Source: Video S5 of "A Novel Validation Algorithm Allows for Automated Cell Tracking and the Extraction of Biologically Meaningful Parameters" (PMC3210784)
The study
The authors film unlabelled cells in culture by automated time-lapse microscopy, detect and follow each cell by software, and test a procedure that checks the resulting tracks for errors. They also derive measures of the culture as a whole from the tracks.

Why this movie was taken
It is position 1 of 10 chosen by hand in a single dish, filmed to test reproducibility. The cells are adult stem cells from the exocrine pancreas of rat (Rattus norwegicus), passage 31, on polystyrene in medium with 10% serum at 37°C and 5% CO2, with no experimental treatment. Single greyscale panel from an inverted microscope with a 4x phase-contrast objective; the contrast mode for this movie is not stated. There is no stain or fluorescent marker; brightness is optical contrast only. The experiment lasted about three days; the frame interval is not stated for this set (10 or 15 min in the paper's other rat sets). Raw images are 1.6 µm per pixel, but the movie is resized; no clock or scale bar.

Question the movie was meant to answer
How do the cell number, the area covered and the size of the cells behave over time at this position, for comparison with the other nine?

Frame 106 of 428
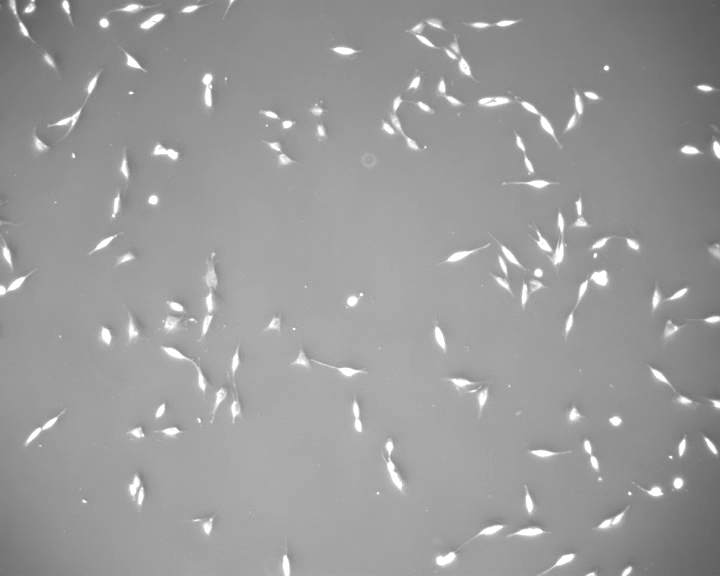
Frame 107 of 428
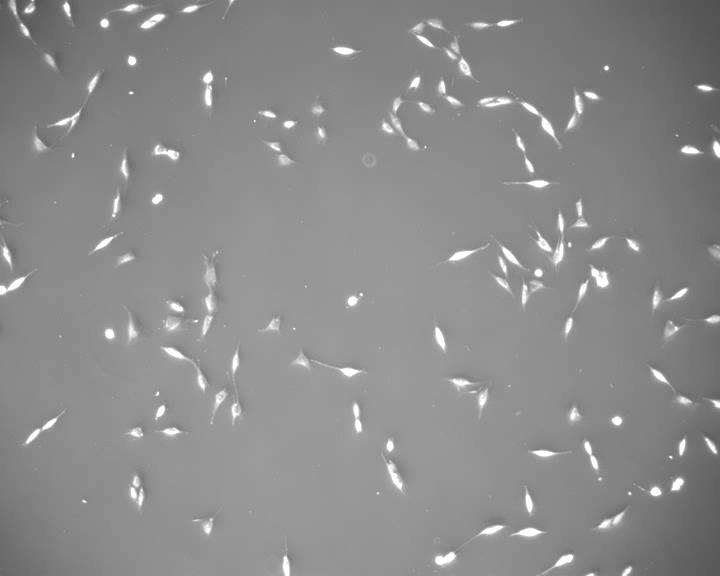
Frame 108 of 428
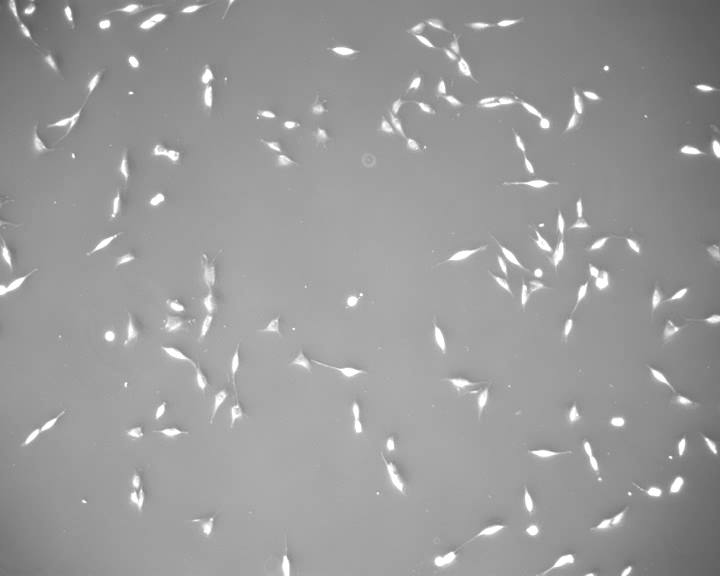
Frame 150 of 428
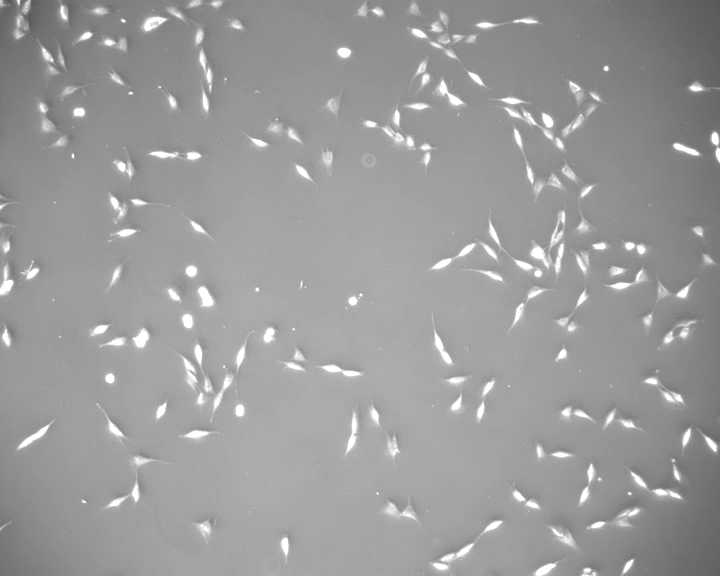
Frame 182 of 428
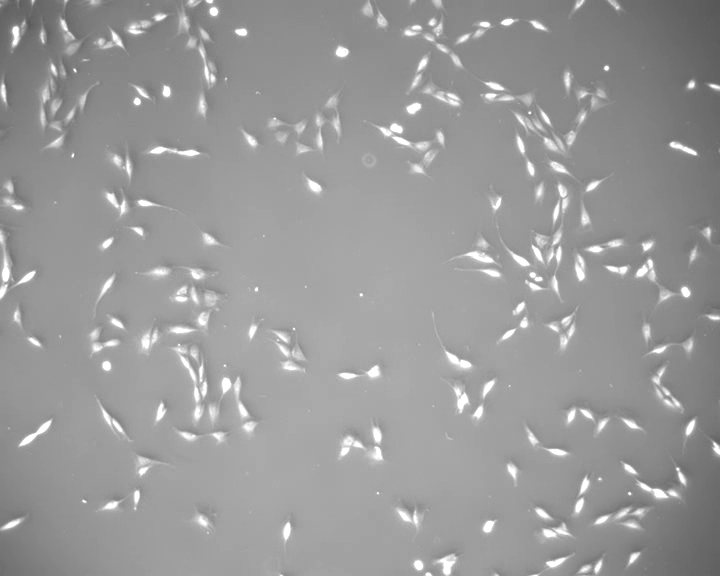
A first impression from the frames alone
Daughters stay joined for many hours, then collapse together within one frame into a large body that never divides again. As followed in the notes, the spindle rounds near frame 62 and forms two end-to-end spindles. These pull together between frames 187 and 188 and respread as one large bright body, still present at 428 with no division seen. A seam near 296-309 keeps two stuck cells possible. Known biology allows a persistent cytoplasmic bridge to regress late; here regression would coincide with what looks like rounding for the next mitosis, so joint mitotic entry may be what pulls the sisters back together. That timing link is inference.

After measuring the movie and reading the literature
Touching sister cells round together, never separate again
In one untreated rat stem-cell culture, one pair of sister cells that lay touching end to end after their birth pulled into one rounded body about 21 hours later, stayed compact much longer than most rounding cells measured here, and flattened into a large lobed body that had not come apart 40 hours later.

What decides the matter cannot be tested here: no nuclear, membrane or dye signal exists, and the body is mostly saturated. Two measures bearing on fusion came out against a full merger. The ball at 192-195 covers 63-68 pixels, like the mother's 58-61, where a doubled sphere should cover about 92; its halo is below the median of 150 ordinary balls.

What is seen is one event in one pair. An isolated spindle-shaped cell rounds between frames 56 and 57 and becomes two end-to-end spindles. They touch in the frames viewed until 187, but the mask splits at 110 and 116, so 'joined' is not shown. Between 187 and 188 their outline shortens from 42 to 14 pixels; it is bilobed for four frames, one ball at 192-195, and spreads from 201. It grows to about 210 pixels and has not separated at 428. Frame differences, registration and neighbours rule out a splice or drift.

The collapse itself is ordinary: the mother rounded as fast, as do 138 uncurated candidates in this movie. Three other touching pairs rounded together and all three gave several daughters; the target is the one of four that did not. It stayed compact 18 frames against a median of 3 for candidate roundings, though 3 of 153 lasted 16 or more and were not inspected.

I favour, at about 45%, incomplete cytokinesis followed by a joint, failed second mitosis. Stuck but separate sisters (30%) remain a strong rival: slits, lobes and a neck return late, and another pair overlapped optically and then parted. 'Never divides' should read 'never separates'.

Timing: at about 10 minutes per frame, inferred from Figure 13B, collapse comes about 21 h after birth, later than the bulk of 10-15 h lifetimes though within the tail. That rounding pulls the sisters together is compatible with one event, not shown by it.

The full sequence was found in 0 of 5 other movies; 12 of 18 candidates were viewed and crowded cases would be missed. Video S2 holds a loose resemblance. In the passages and two figures opened, the source mentions merging as a tracking error and fusion as rare, without this cell. The nearest paper opened, PMC5823655, describes late connections in fibroblasts resolved by traction, with binucleation a minority. This is one unlabelled case of a known kind.

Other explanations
1. Two separate sisters that touch, round together, fail or skip division and respread stacked: 30%. For: mask split at 110-116, seam to 144, slits at 258-322 and 372, neck at 350-356, single-cell footprint at 192-195. A second isolated pair in this movie overlapped optically at about 198-232 and was apart by 245, so 1 of 1 such comparison shows that optical merging alone proves nothing. Against: no separation in 240 frames.

2. Rounding not mitotic (loss of traction or stress in a poorly spread pair): 15%. For: late timing, long rounding, lasting brightness. Against: one-frame rounding like mitotic entry, then spreading and growth. No mitotic marker tests this.

3. A second cytokinesis did occur (196-206, or near 284-296) and its products stayed in a clump of two to four cells: 9%. For: two or three lobes after 284. Against: no clean cleavage furrow seen in 188-203. Saturation leaves it untested.

4. Splice, dropped frame, drift, lamp or identity swap: about 1%; excluded at 187-188 by checks.

Death is not favoured: area grows to about frame 308 and no fragments are seen.

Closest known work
Nearest paper opened: PMC5823655 (passages), human BJ fibroblasts. Without adhesion the midbody dissolves while the sisters stay connected for hours; most then separate by traction after re-plating, and furrow regression with binucleation is the minority. Same: late connection and dependence on traction in adherent, non-transformed cells. Differs: suspension treatment, labels, hours rather than a cycle, no joint rounding reported in the passages read. Left as new, if the inference held: an untreated pair that regains two-cell shape for about 21 h and re-merges at a joint rounding. This rests on one unlabelled event.

Abstract openings only: PMC5355243, asbestos, cytokinesis failure to binucleate intermediates and abnormal next mitoses, by long-term live imaging; PMC9957731, polyploid giant cancer cells by karyokinesis without cytokinesis and endomitosis; PMC12217976, BLM-deficient cells ultimately abandon cytokinesis; PMC4571092, substrate compliance and completion of division, a lead for poor spreading.

Source PMC3210784 (opened): fusion mentioned only as rare.

Five searches returned no paper on sisters joined for a cycle that merge at joint mitotic rounding. From memory this is described in abscission-defective cells; that is an untested lead.

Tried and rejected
Dropped frame, drift, lamp flash at 187-188: rejected. 'One-frame collapse is itself unusual': rejected. Upper-right pair in the main movie as a second example: rejected, it comes apart. S10 frames 31-32 and S12 frame 106: debris passing over cells. S8 frame 23, S6 frame 48, S12 frame 127: single-cell divisions. Halo as a proxy for height: came out against a double-volume sphere. A first detector run timed out after two movies and was rewritten. Not done: viewing 6 of 18 candidates, inspecting the 3 long-rounding controls, timing joint pairs by the same rule, measuring how long ordinary sisters touch, and any reading of nuclei (saturated).

